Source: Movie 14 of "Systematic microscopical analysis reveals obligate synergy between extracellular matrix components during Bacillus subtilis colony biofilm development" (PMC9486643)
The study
The authors use time-lapse confocal imaging to follow colony biofilms of B. subtilis NCIB 3610 and mutants lacking extracellular matrix genes, growing on MSgg agar at 30 °C. On agar this species grows as long chains of connected cells.

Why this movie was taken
It is part of a set imaging the colony edge in each strain. This one is the tapA deletion; TapA is a secreted protein that may anchor TasA fibres to the cell. About 20% of founding cells make GFP constitutively (bright, shown in grey); the other 80% are unlabelled, to give contrast. Single panel, 10x objective; the outward direction from the colony is left to right. One frame every 10 min; the printed clock gives time since cells were deposited, 10 h 30 min to 23 h. Scale bar 100 µm.

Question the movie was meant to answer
How does the biomass at the colony edge behave over time without TapA, and at what rate does the edge position change, if at all?

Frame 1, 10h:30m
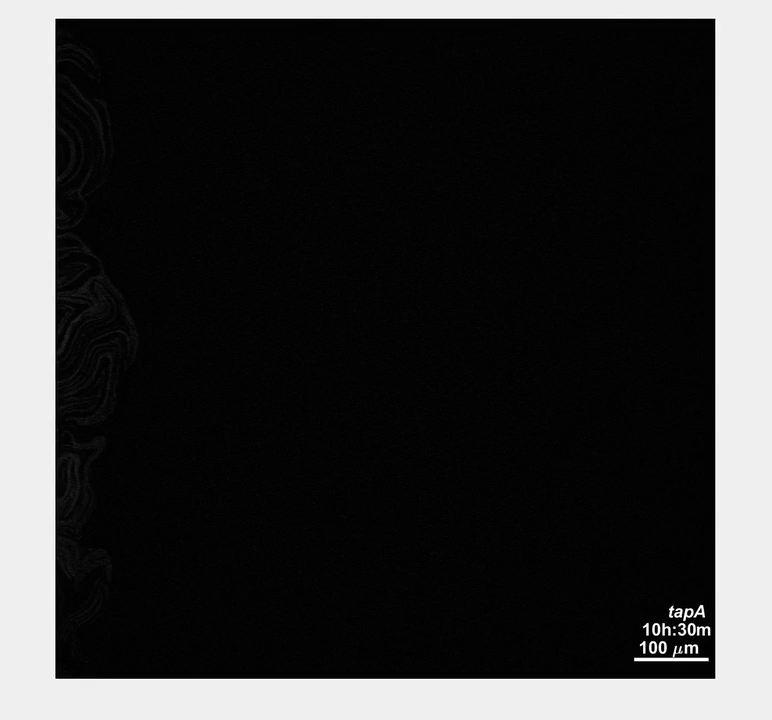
The tapA colony edge is a thin front of folded cell chains beginning to spread over bare agar. In B. subtilis, cells committed to biofilm growth shut down motility and separation, so daughters stay joined end to end. As every cell elongates, the chain lengthens throughout, and because its neighbours and friction with the agar confine it, it buckles into loops. That folding is visible here: GFP-labelled lineages form parallel, curving strands, while the dark gaps between them probably hold unlabelled sibling chains. The outermost strands run along the margin and turn back inward, with few free ends, so the edge is a row of rounded lobes reaching up to about 110 µm into the field, with clefts between them. The agar beyond is empty, with no detectable labelled cells ahead of the front.

The strands are faint, which suggests a biomass only one or a few cells thick, though exposure could contribute.

In wild type, exopolysaccharide, TasA fibres and the BslA surface coat bind chains together; exopolysaccharide also helps draw water from the agar, which can aid spreading. Without TapA, TasA fibre assembly or anchoring should be impaired while exopolysaccharide genes remain intact. The movie tests whether such an edge advances steadily, stalls or retreats.

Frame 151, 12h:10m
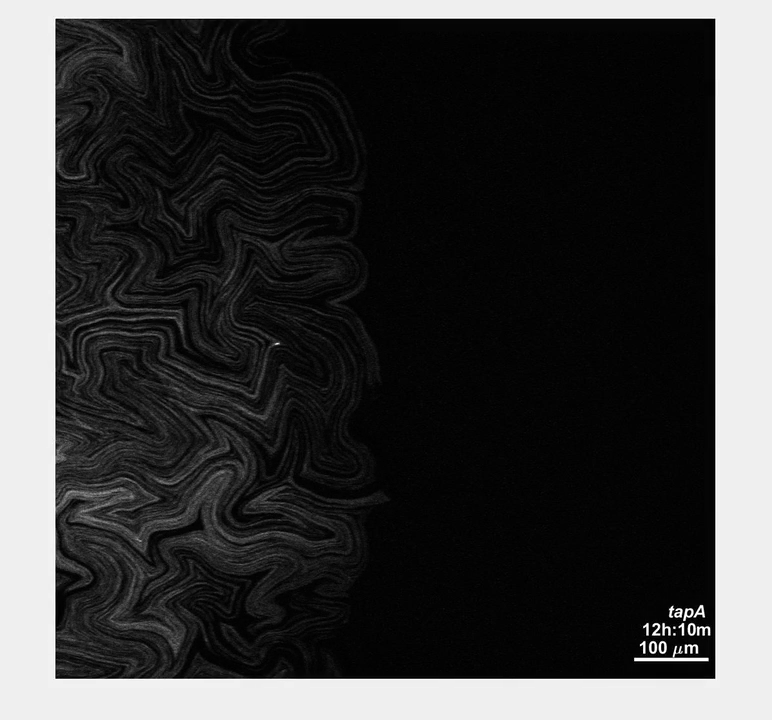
The tapA edge advances quickly and steadily, so losing TapA does not stall spreading at this stage. The leading cells move from about 110 to 440 µm into the field in 100 min, roughly 3.3 µm/min, and the margin as a whole averages about 3.5 µm/min, with no pause or retreat.

Growth at the rim alone does not drive this. One unusually bright cell or cluster, starting about 120 µm behind the leading lobes, travels outward at about 3 µm/min and lags the edge by only 20 to 30 µm more after 90 min. Chains farther back move more slowly: by 12h:00m, speed falls from just over 3 µm/min in the outermost 100 µm to about 1.5 µm/min some 350 µm behind the margin. The biomass therefore stretches outward as it advances. Probably each elongating chain adds length, so speed accumulates toward the margin; osmotic swelling from exopolysaccharide could add to it, but the movie cannot separate the two.

Chains stay side by side as they move, while their loops sharpen into zigzags, as expected when confined filaments lengthen and buckle. Interior GFP also rises overall, suggesting thickening behind a still-thin front.

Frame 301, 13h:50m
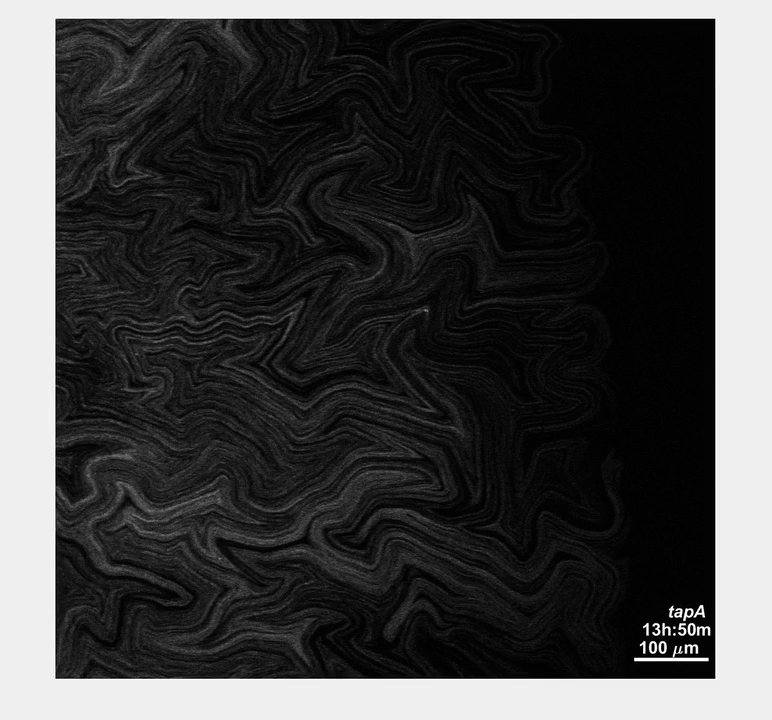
The tapA edge keeps advancing at about 3.2 µm/min, at most about a tenth slower than before, and its lobes reach roughly 730 to 770 µm into the field. The bright cell followed earlier slows from about 2.8 to 1.6 µm/min, and its distance to the margin grows from about 120 to 240 µm. A second bright spot deeper in the colony moves only about 1.1 µm/min.

Speed also falls at each fixed place: chains about 150 µm into the field drop from 1.8 to 0.55 µm/min. Yet chains about 275 µm behind the moving margin travel at roughly half the edge's speed both early and late in this interval. The stretching zone therefore seems to travel with the front, probably because elongation along the agar is strongest in younger biomass. The outer band doubles in width in about 100 min, a plausible growth time, though swelling could contribute.

Neighbouring strands stay aligned while their folds are carried outward and reshaped. A spur that led the front bends sideways along the margin and is nearly overtaken.

Interior GFP now alternates between bright and dim frames, but its brighter frames keep rising. The bare agar dims along with the cells, so the dips are probably detection changes and do not show that thickening has stopped.

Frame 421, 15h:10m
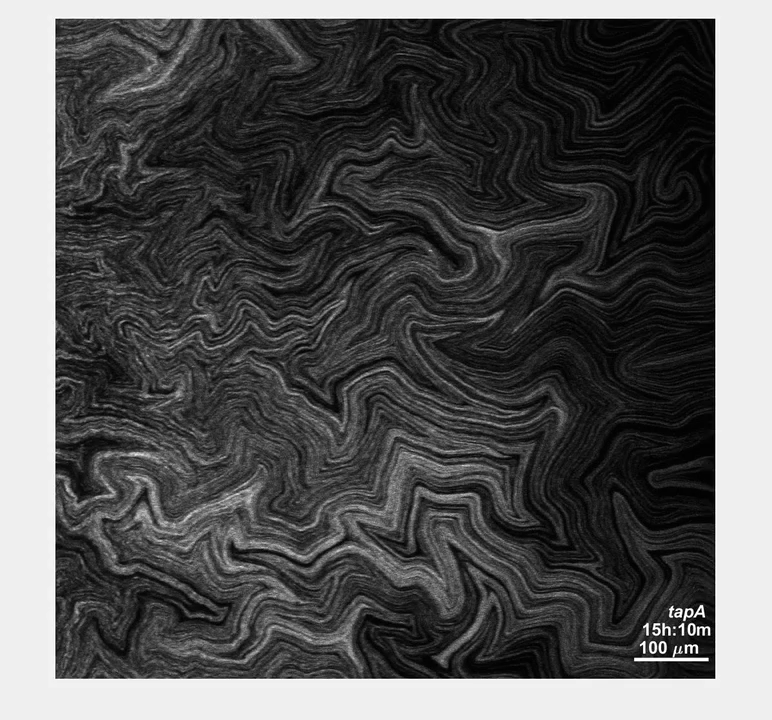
The tapA front keeps advancing at about 3 µm/min until its leading part leaves the field around 14h:40m to 14h:50m. From here the movie can follow only the biomass behind the edge, so its rate is no longer measured directly.

That biomass is still stretching outward, but it slows at every place as the front moves away. Chains about 50 µm into the field fall from roughly 0.3 to 0.1 µm/min, those near 340 µm from 0.8 to 0.4, and those near 530 µm from 1.6 to 0.6, while chains closest to the margin still move at nearly 3 µm/min until about 14h:20m. This fits an expansion zone that travels with the front, probably mainly through chain elongation.

Neighbouring chains stay parallel while rounded bends sharpen into stacked chevrons and hairpins, as expected when confined filaments lengthen and buckle. Lobes at the margin press together and close the clefts between them, one lobe curls into a spiral, and the overtaken spur survives as an enclosed hairpin.

GFP jumps within 10 min, dips and rebounds, too fast for growth, so single frames cannot report thickness.

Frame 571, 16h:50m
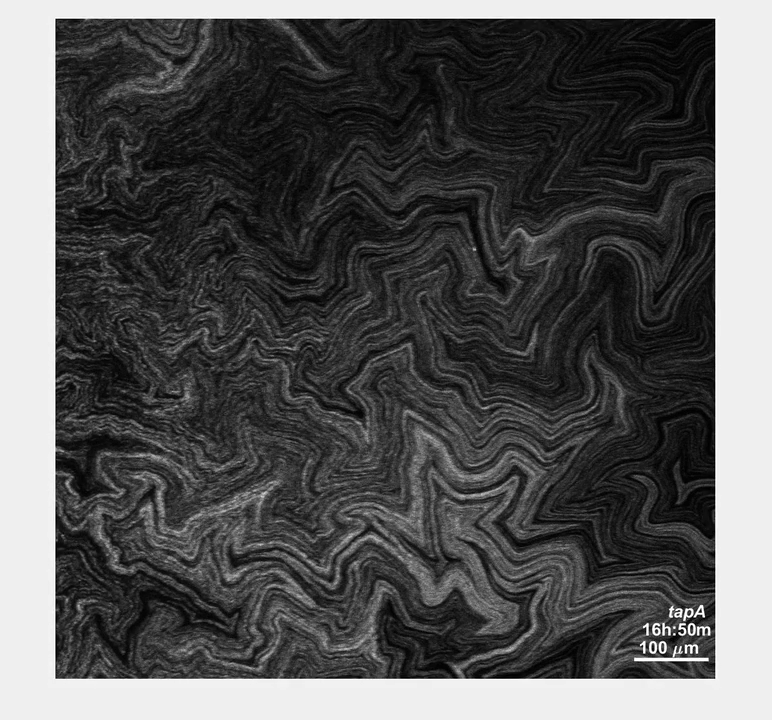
The tapA biomass behind the departed front keeps moving outward but slows further, while its chains go on folding. One chain bend about 690 µm into the field falls from roughly 1 to 0.5 µm/min. Folds near 550 to 600 µm now average only 0.3 to 0.5 µm/min, those near 250 µm about 0.1, and the innermost chains barely shift.

Uniform elongation of the whole biomass should keep speed roughly constant at a given place and accelerate each fold, so the continued slowing supports expansion along the agar that is concentrated in a zone travelling with the front, which has left this region behind. Nutrient depletion, friction or growth upward could explain the slowdown; one plane cannot separate them.

Growth has probably not stopped, because broad plateaus buckle into W-shaped folds while neighbouring chains stay aligned. GFP in the outer third of the field also climbs from about 0.4 to 0.7 of the interior level, a comparison that the frame-to-frame flicker largely cancels, so the younger biomass is probably thickening or packing more densely. No retreat appears here, but the movie cannot say whether the edge itself is slowing.

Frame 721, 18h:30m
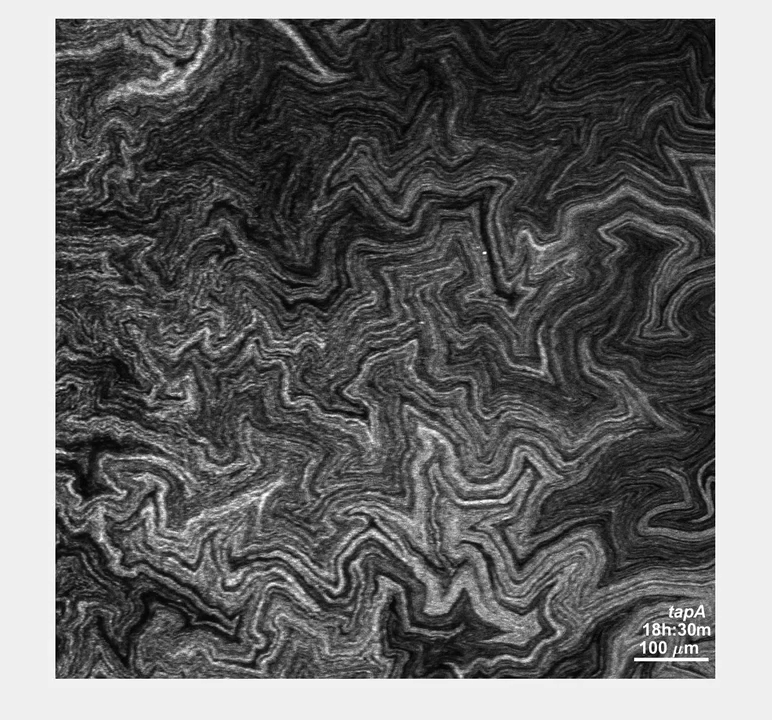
The tapA biomass left behind the front is now close to holding its place on the agar, while its chains still crowd and fold. Chain bends near 690 µm into the field creep outward at roughly 0.3 µm/min, down from about 0.55, a bright spot near 560 µm moves about 0.15, and the innermost chains hardly shift. Slowing at fixed places fits my earlier idea of an expansion zone that has travelled on.

The chains have not stopped lengthening, probably: an open S-shaped bend near the outer side closes into a tight hairpin because its outward turn keeps moving while its inward turn stays put, and smooth domes become angular, flat-ended loops. Confined elongation would do this, although compression by neighbouring biomass could also tighten folds without new growth.

Neighbouring strands remain side by side, with no widening gaps or retreat, so this interior stays cohesive without TapA. GFP brightness again fluctuates too quickly to report growth, and the edge's own rate remains unseen.

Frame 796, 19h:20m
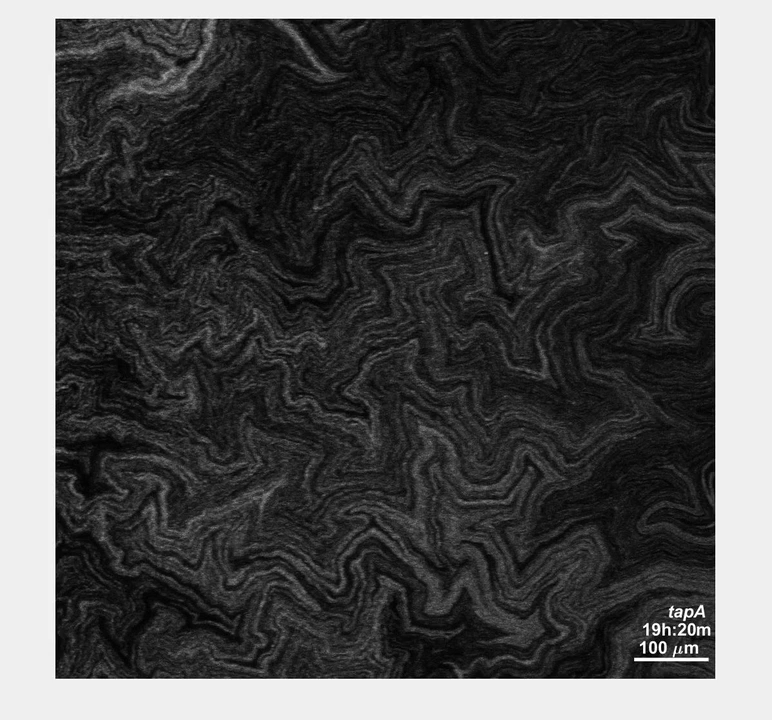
The tapA biomass left behind the front has almost stopped moving along the agar. The bright spot, now near 580 µm into the field, creeps outward only about 2 µm in 50 min, roughly 0.04 µm/min. The innermost chains shift by the same 2 µm, so some or all of this is probably drift of the whole field rather than local expansion. Most chain bends and clefts keep their places and shapes. Real movement remains mainly at the outermost visible side, where chains advance about 4 to 5 µm, curved strands shift and a curl becomes clearer.

This weakens my earlier inference of continued lengthening for most of this region: in-plane elongation is now too slow to detect here. Cells may be short of nutrients or held by friction and crowding, or they may be adding biomass upward, which this single plane would miss.

Chains stay side by side without retreat or opening gaps, so the interior remains cohesive without TapA. The GFP dimming alternates with recovery between 10-min frames, so it does not report cell loss. The edge's own rate is still unseen.

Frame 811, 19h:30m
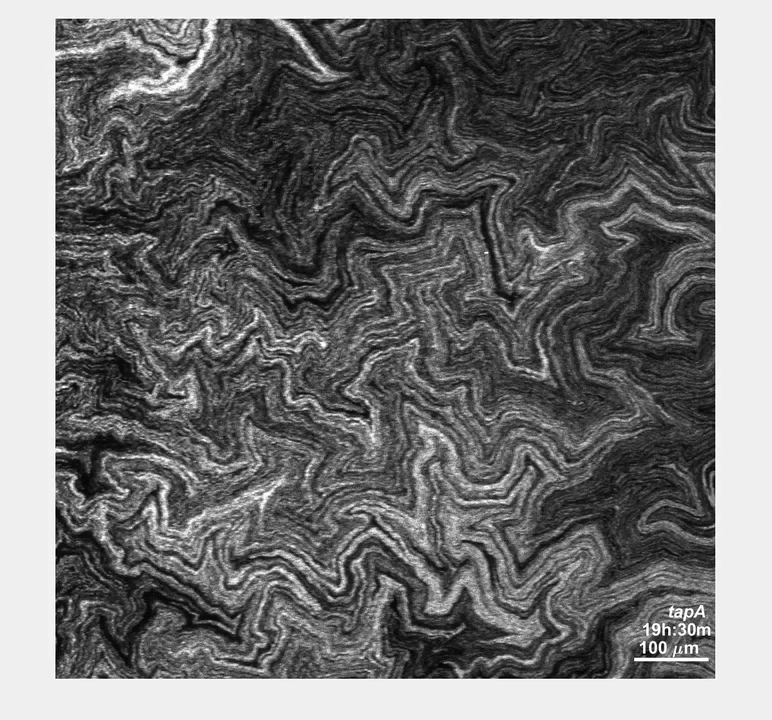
The tapA biomass behind the departed front did not visibly move or refold in these 10 min. The bright spot near 580 µm into the field, the hairpins beside it and the chevrons further in all keep their places, and even the curled chains on the outer side barely shift. At the recent creep of about 0.04 µm/min, cells would move less than 1 µm, too little to resolve here, so this fits a nearly arrested interior but cannot prove that growth has stopped.

GFP rises about 2.3-fold in the same strands, by the same factor across the whole field and without any change in sharpness. With the roughly 100-min doubling inferred earlier, growth would add only about 7% in this time, so the jump is most likely a detection or excitation change, not new cells, new expression or a focus shift. The recovered signal shows the labelled lineages still continuous and aligned with their neighbours, supporting the view that the earlier dimming was not cell loss. The edge itself remains out of view.

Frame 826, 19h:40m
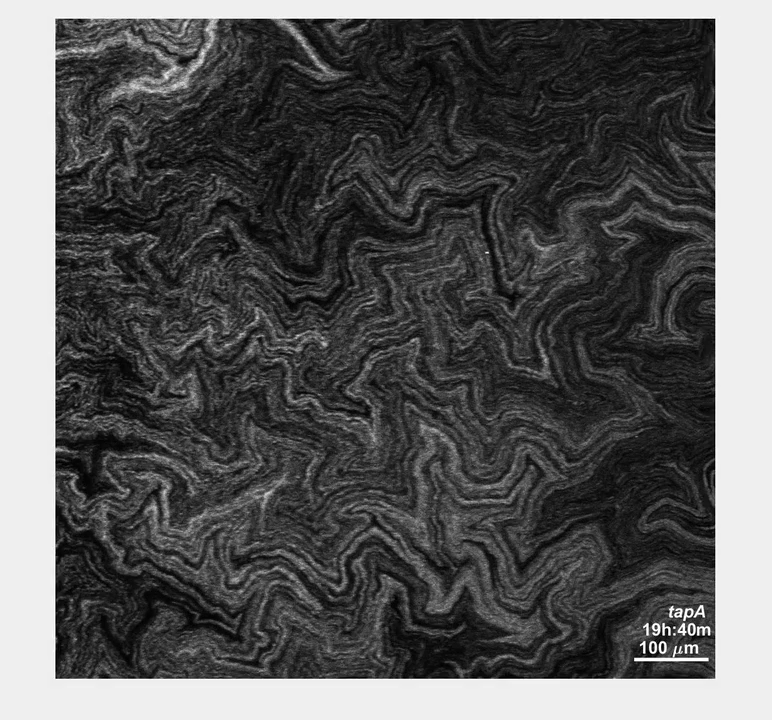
The tapA biomass behind the departed front stays in place for another 10 min. The hairpins, the stacked chevrons further in and the curled chains on the outer side all keep their positions and angles, and no chain visibly slides past its neighbour. Any lengthening along the agar is therefore too small to see at this interval. This again fits a nearly arrested interior, though slow growth or upward growth would go undetected.

GFP falls back across almost every strand, undoing the previous jump, while each labelled lineage remains continuous. GFP is normally a stable protein, and dilution by growth could not dim it this much in 10 min without the chains visibly expanding. Widespread cell lysis would probably leave breaks or gaps, and none appear. A focus or detection change is therefore the likeliest cause. The interior remains cohesive without TapA, and the edge's own rate is still unseen.

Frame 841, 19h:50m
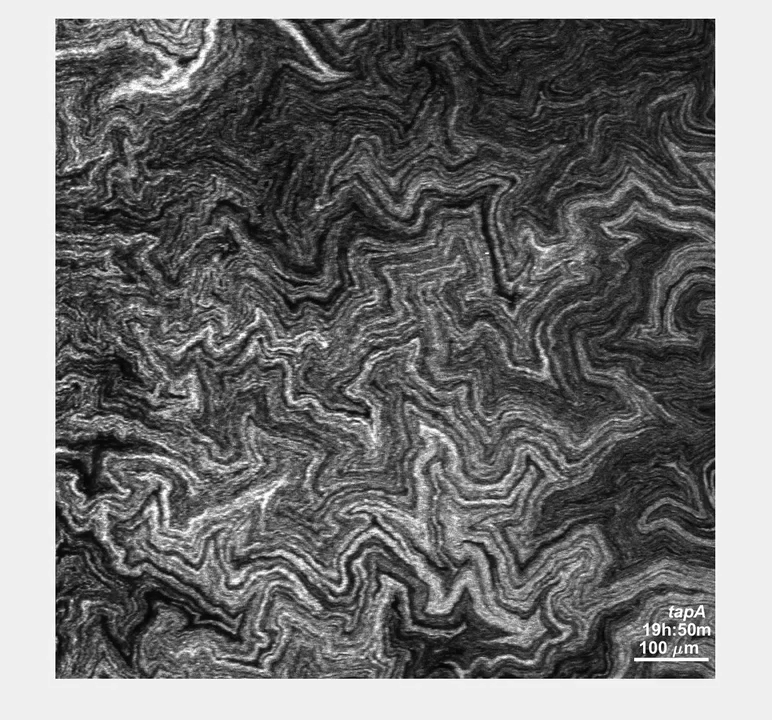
The tapA biomass behind the departed front again shows no resolvable movement or refolding over these 10 min. The zigzags, hairpins and narrow clefts keep their positions and angles, and the labelled lineages stay flush with their neighbours. The interior therefore remains nearly arrested along the agar and cohesive without TapA, although slow or upward growth would still escape this plane.

GFP brightens again in the same strands, by about 1.6-fold on the inner and outer sides of the field alike, while the strands stay equally sharp. With no matching expansion, and with no unevenness to suggest a tilted or shifting focal plane, this is most likely a detection or excitation change. The same lineages returning intact supports the earlier conclusion that the dimming was not lysis. The edge is still out of view, so this interval adds nothing about its rate.

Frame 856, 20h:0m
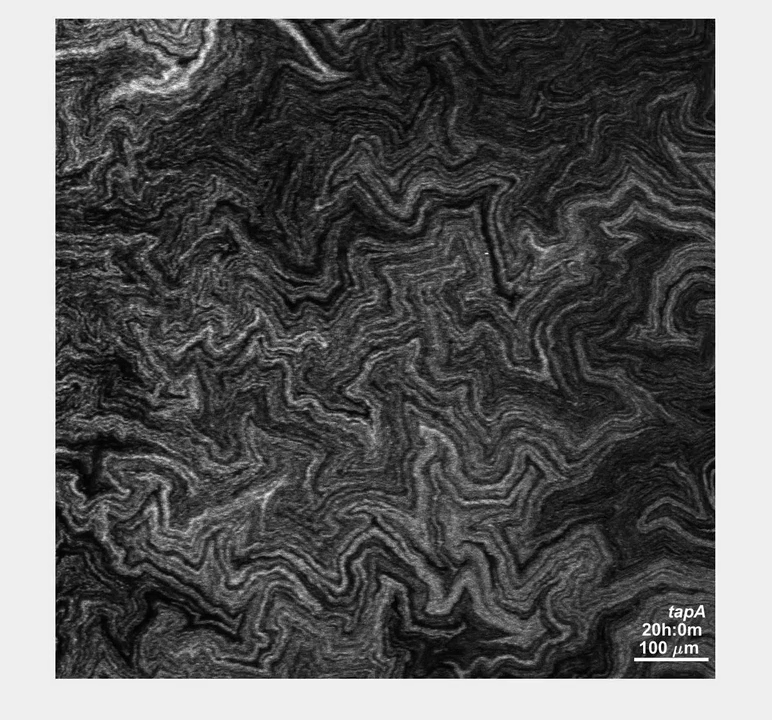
The tapA biomass behind the departed front again shows no resolvable movement or refolding. The bright spot near 580 µm into the field, the deep hairpin beside it, the zigzags further in and the curled chains on the outer side all keep their positions. Over 10 min this limits sliding along the agar to roughly 0.1 µm/min, so the interior remains nearly arrested in this plane, though slow or upward growth would be missed.

GFP dims to about 70% in the same strands that had just brightened, on the inner and outer sides alike, while each labelled lineage stays continuous and pressed against its neighbours. Dilution by growth would require visible expansion, and widespread lysis should leave breaks, so a detection or excitation change that scales the whole field remains the likeliest cause. The chains therefore stay cohesive without TapA, with no retreat here. The edge is still out of view, so its rate remains unknown.

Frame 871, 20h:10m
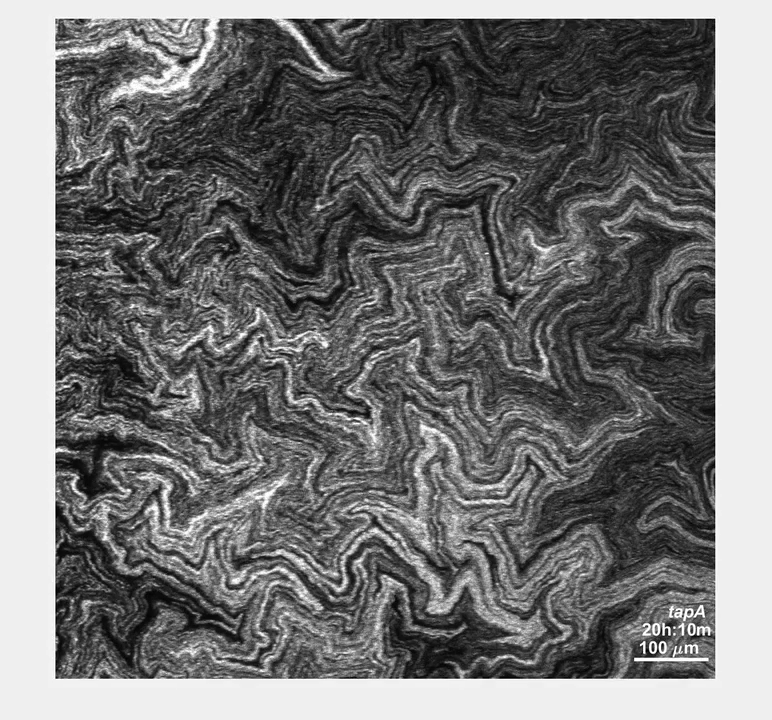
The tapA biomass behind the departed front again did not visibly move or refold. The zigzags, the deep hairpin and the outer curled chains keep their positions and angles, and neighbouring lineages stay pressed together with no new gaps. Sliding along the agar therefore remains near the limit of what 10 min can resolve, which fits a nearly arrested, cohesive interior without TapA. Slow lengthening or upward growth could still go unseen.

GFP brightens about 1.5-fold in the same strands, equally toward the colony interior and toward the outer side, reversing the last dimming. Brightness has now risen and fallen in alternate frames since 19h:30m. Neither growth, new GFP synthesis nor lysis would plausibly switch back and forth like this while the chains hold still, so a detection or excitation change across the field remains the likeliest cause. The edge is still out of view, so its rate stays unknown.

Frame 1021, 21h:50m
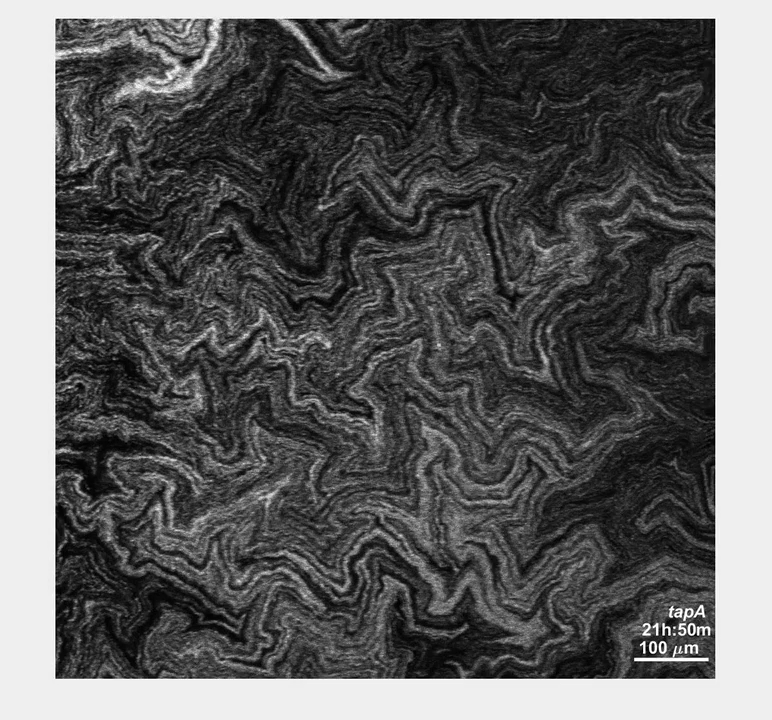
Over these 100 min the tapA biomass behind the departed front is almost locked in place. The bright spot near 580 µm into the field creeps outward only about 2 µm, roughly 0.02 µm/min, and the chevrons and deep hairpin keep their shapes. This tests growth better than the 10-min steps did: at the roughly 100-min doubling inferred earlier, chains would have doubled in length and refolded heavily. In-plane elongation has therefore nearly ceased here, probably through nutrient shortage or crowding, though upward growth could be missed.

The earlier gradient has reversed. The innermost chains shift outward about 5 µm while the outer side hardly moves, shortening this region by roughly 0.6% outward with little change sideways. Stage drift alone would move every chain equally, so older biomass may be pressing gently against younger biomass that no longer yields, although a small imaging distortion is possible.

Chains nearer the outer side still remodel: a rounded arch becomes squarer, and the curl inside it gains a kink, as compression by neighbours or residual elongation could produce.

GFP stays fairly high at several times before dimming again, with lineages still continuous, so the dimming does not indicate lysis. The interior neither retreats nor separates without TapA; the edge's rate remains unseen.

